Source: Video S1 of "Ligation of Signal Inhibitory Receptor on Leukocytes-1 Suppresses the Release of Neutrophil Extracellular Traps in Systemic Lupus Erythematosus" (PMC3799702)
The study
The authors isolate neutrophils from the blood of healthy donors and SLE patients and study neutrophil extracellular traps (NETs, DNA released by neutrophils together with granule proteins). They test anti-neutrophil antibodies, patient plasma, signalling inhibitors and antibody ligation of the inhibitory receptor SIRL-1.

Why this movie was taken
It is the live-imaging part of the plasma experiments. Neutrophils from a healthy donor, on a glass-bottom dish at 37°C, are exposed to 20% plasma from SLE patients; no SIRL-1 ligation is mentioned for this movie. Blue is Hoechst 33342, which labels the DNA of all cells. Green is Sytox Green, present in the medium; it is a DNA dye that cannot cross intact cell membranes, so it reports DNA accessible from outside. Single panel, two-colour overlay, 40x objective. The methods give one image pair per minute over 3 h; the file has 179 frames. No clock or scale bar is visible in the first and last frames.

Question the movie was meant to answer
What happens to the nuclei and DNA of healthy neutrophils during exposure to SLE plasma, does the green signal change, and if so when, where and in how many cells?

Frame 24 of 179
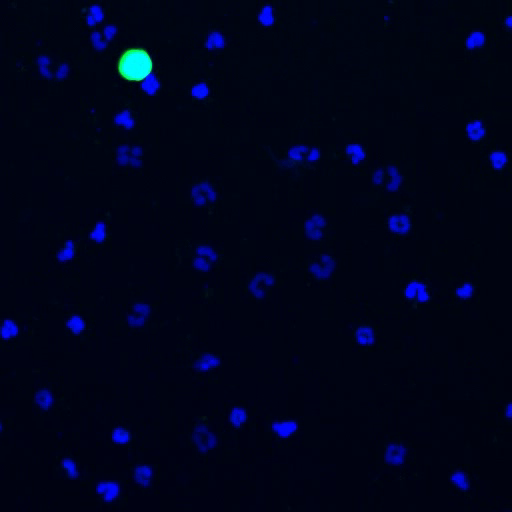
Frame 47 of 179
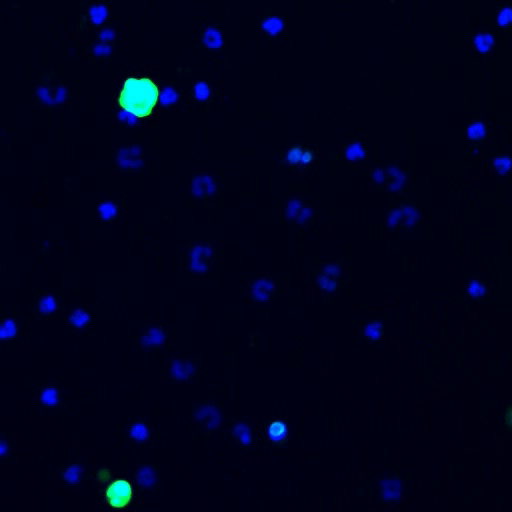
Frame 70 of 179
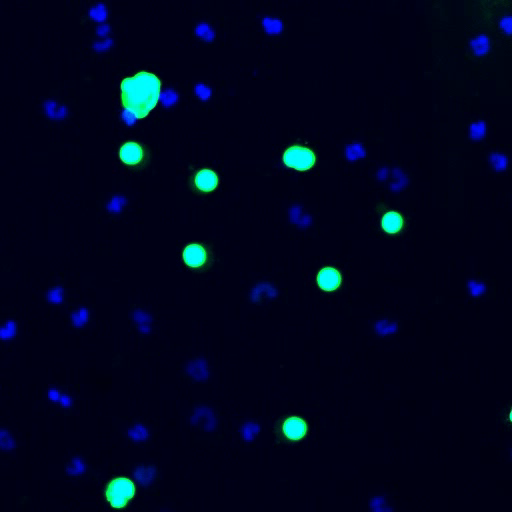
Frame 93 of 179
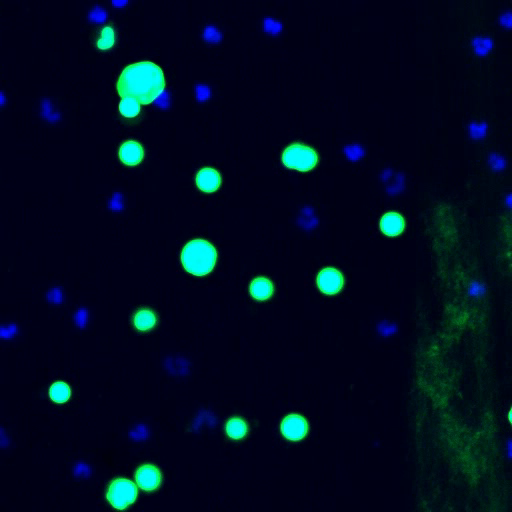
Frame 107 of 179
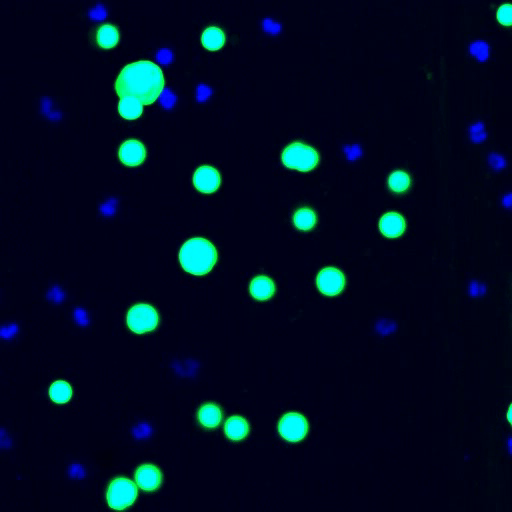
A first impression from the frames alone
Many compact neutrophils stop moving at about 30-40 minutes, shortly before the first tracked death, then stay Sytox-negative for an hour or more. Seen: many compact nuclei change place between sampled frames up to about frame 31. From about frames 36-41 many hold nearly the same position through later sheets. Some die in place long afterwards, such as the cell between the clouds near frame 164; others survive to the end. Some cells still move, so the arrest is partial. My notes stressed continued crawling and missed this shift. Inference: plasma antibodies or immune complexes may lock cells onto the surface through Fc receptors and integrins, making arrest an early step before death. Loosely attached cells that simply settle could give the same pattern.

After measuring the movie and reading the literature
Neutrophils slow down during the first 45 minutes
In one movie of human neutrophils in lupus plasma, all 25 cells followed continuously moved less at 41-60 minutes than in the first 25 (13 of them by more than half), but slowing did not detectably predict death, and at least four later arrivals still travelled fast.

The decisive test, the same filming in healthy plasma, cannot be run: this is the only movie. Nor is there a receptor block, brightfield or unlit field. What follows is therefore about behaviour, not cause.

The slowing is real. Of 25 Sytox-negative cells followed from the start to at least frame 60, all 25 moved less at frames 41-60 than in the first 25. Mean displacement over five minutes stays near 11 pixels to frame 25, then falls to 6.8, 6.2, 5.0 and 3.9. Among compact cells, which the reader named, 19 of 19 slowed. A second tracker puts the change near frame 38, and drift is negligible.

"Stop" is too strong. Only 13 of 25 fell by more than half, and 7 of 14 early movers fell below 5 pixels. Individual last large moves scatter from frame 12 to 84, and a tracker-free measure declines smoothly. Spread cells slow later than compact ones. The first visible resident death begins at frames 42-43, so the order the reader described holds on average.

The link to death is not supported. Cells slow at frames 36-45 did not die more than moving ones; log-rank z is -1.2 to -1.5, if anything the other way. Stop time does not predict Sytox time (rho -0.32, p=0.19, n=18), and waits run from 2 to 134 minutes. Six movers survived to the end; two more were lost. The sample would miss a weak effect.

Nor does one plasma clock act on every cell. From frame 92 live cells enter and travel fast: five entrant tracks made large moves in 57% of windows, 19 residents in none. Entrants are selected for moving, two edge-born tracks stayed put, and one of the five may be misjoined, so this is suggestive. It keeps imaging light open as a cause, since light can trigger NETs locally.

My leading guess is attachment to uncoated glass with general activation. Early motion is nearly diffusive and late motion persistent; one dead object also lurches early and then steadies, though live cells touch it. Against this, three compact tracks moved 42-68 micrometres in 14 minutes, so real crawling was lost too.

All four figures were viewed. Only Figure 4A shows this experiment, as cropped stills; no motility is reported. Arrest of movement before NETs is already known, with an elastase-actin mechanism. What is left is a modest measured case: per-cell waits and a null link to death in one uncontrolled movie.

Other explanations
1. Plasma immune complexes lock cells through Fc receptors/integrins as an early step to death (first reader), about 12%. Deciding tests (control plasma, receptor block) cannot be run. The part testable here came out null: landmark at frames 36-45, log-rank z for slow cells -1.25, -1.33, -1.49 at cut-offs 3, 5, 8 px (slow 15, 23, 30 of 37), slower cells if anything dying less; compact only z=-1.21, n=19; a strong planted relation gave z=6.2, so weak effects could be missed. Stop time against Sytox time rho -0.32, p=0.19, n=18; speed against death time -0.26, p=0.11, n=38. Some cells keep making >10 px moves to within 2-6 min of death. For: arrest before NETs is reported elsewhere, and the source discusses Fc receptors. Plasma-driven arrest unrelated to death: a further 12%.

2. Imaging light stops scanned cells, about 20%. For: 19 residents had no >15 px window at frame 90 or later, 5 entrants 57%, in the same plasma; UVA/blue light causes NETosis confined to the lit area. Against: entrants are selected for moving, and of other late tracks two born at the edge (72, 82) stayed there about 50-90 min, apart from a late jump of 82 that looks like a link error; one entrant crossed for over 20 min without stopping; dead cells also enter from outside; dose unknown; no unlit field.

3. Tracking, drift or loss of fast cells, about 5%. Against: 25 of 25 same-cell result, two trackers.

4. Fading of isolation-induced activation, about 6%; untested.

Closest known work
- PMC4471680, nearest, opened at passages: states that neutrophil chemotaxis is arrested as the nucleus begins to decondense; elastase degrades F-actin, actin drops by 30 min with Candida, and elastase-inhibited cells keep chemotaxing. Same: movement lost before NETs. Differs: other stimulus, mechanism tested. Left as new: per-cell waits (2-134 min, n=18) and the lack of a detectable link from slowing to death in one lupus-plasma movie.
- PMC6823194, opened at passages: UVA/blue-light NETosis restricted to the lit area; no motility in passages read.
- PMC10418979, abstract and passages: flattening and cytoskeletal change precede nuclear swelling; other activators; no tracking found.
- PMC5423591, opened at passages: live NETosis imaging, spontaneous death in controls after 3 h; no motility result found.
- PMC8718804, abstract only: motility as a phototoxicity readout in a cancer line.
- PMC7132277, not available.
Titles and abstracts returned by eight searches showed no neutrophil tracking in lupus plasma.

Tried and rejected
- Synchronous stop: rejected; scattered stop times, smooth fits better.
- Slowing as a predictor of death: null in three analyses.
- Drift, departure or tracker artefact: rejected.
- Irreversible arrest of every cell in view: rejected; fast cells enter from frame 92.
- My earlier statement that eight stopped cells never died: corrected to six followed to the end and two lost.
- My earlier statement that spread cells slow in the same way: narrowed; their averages fall later.
- Late jump of track 82: probably a link switch, not used. Track 77 (11 frames) may also be misjoined, so entrant speeds are rough.
- First tracker linked fast cells loosely; data retracked.

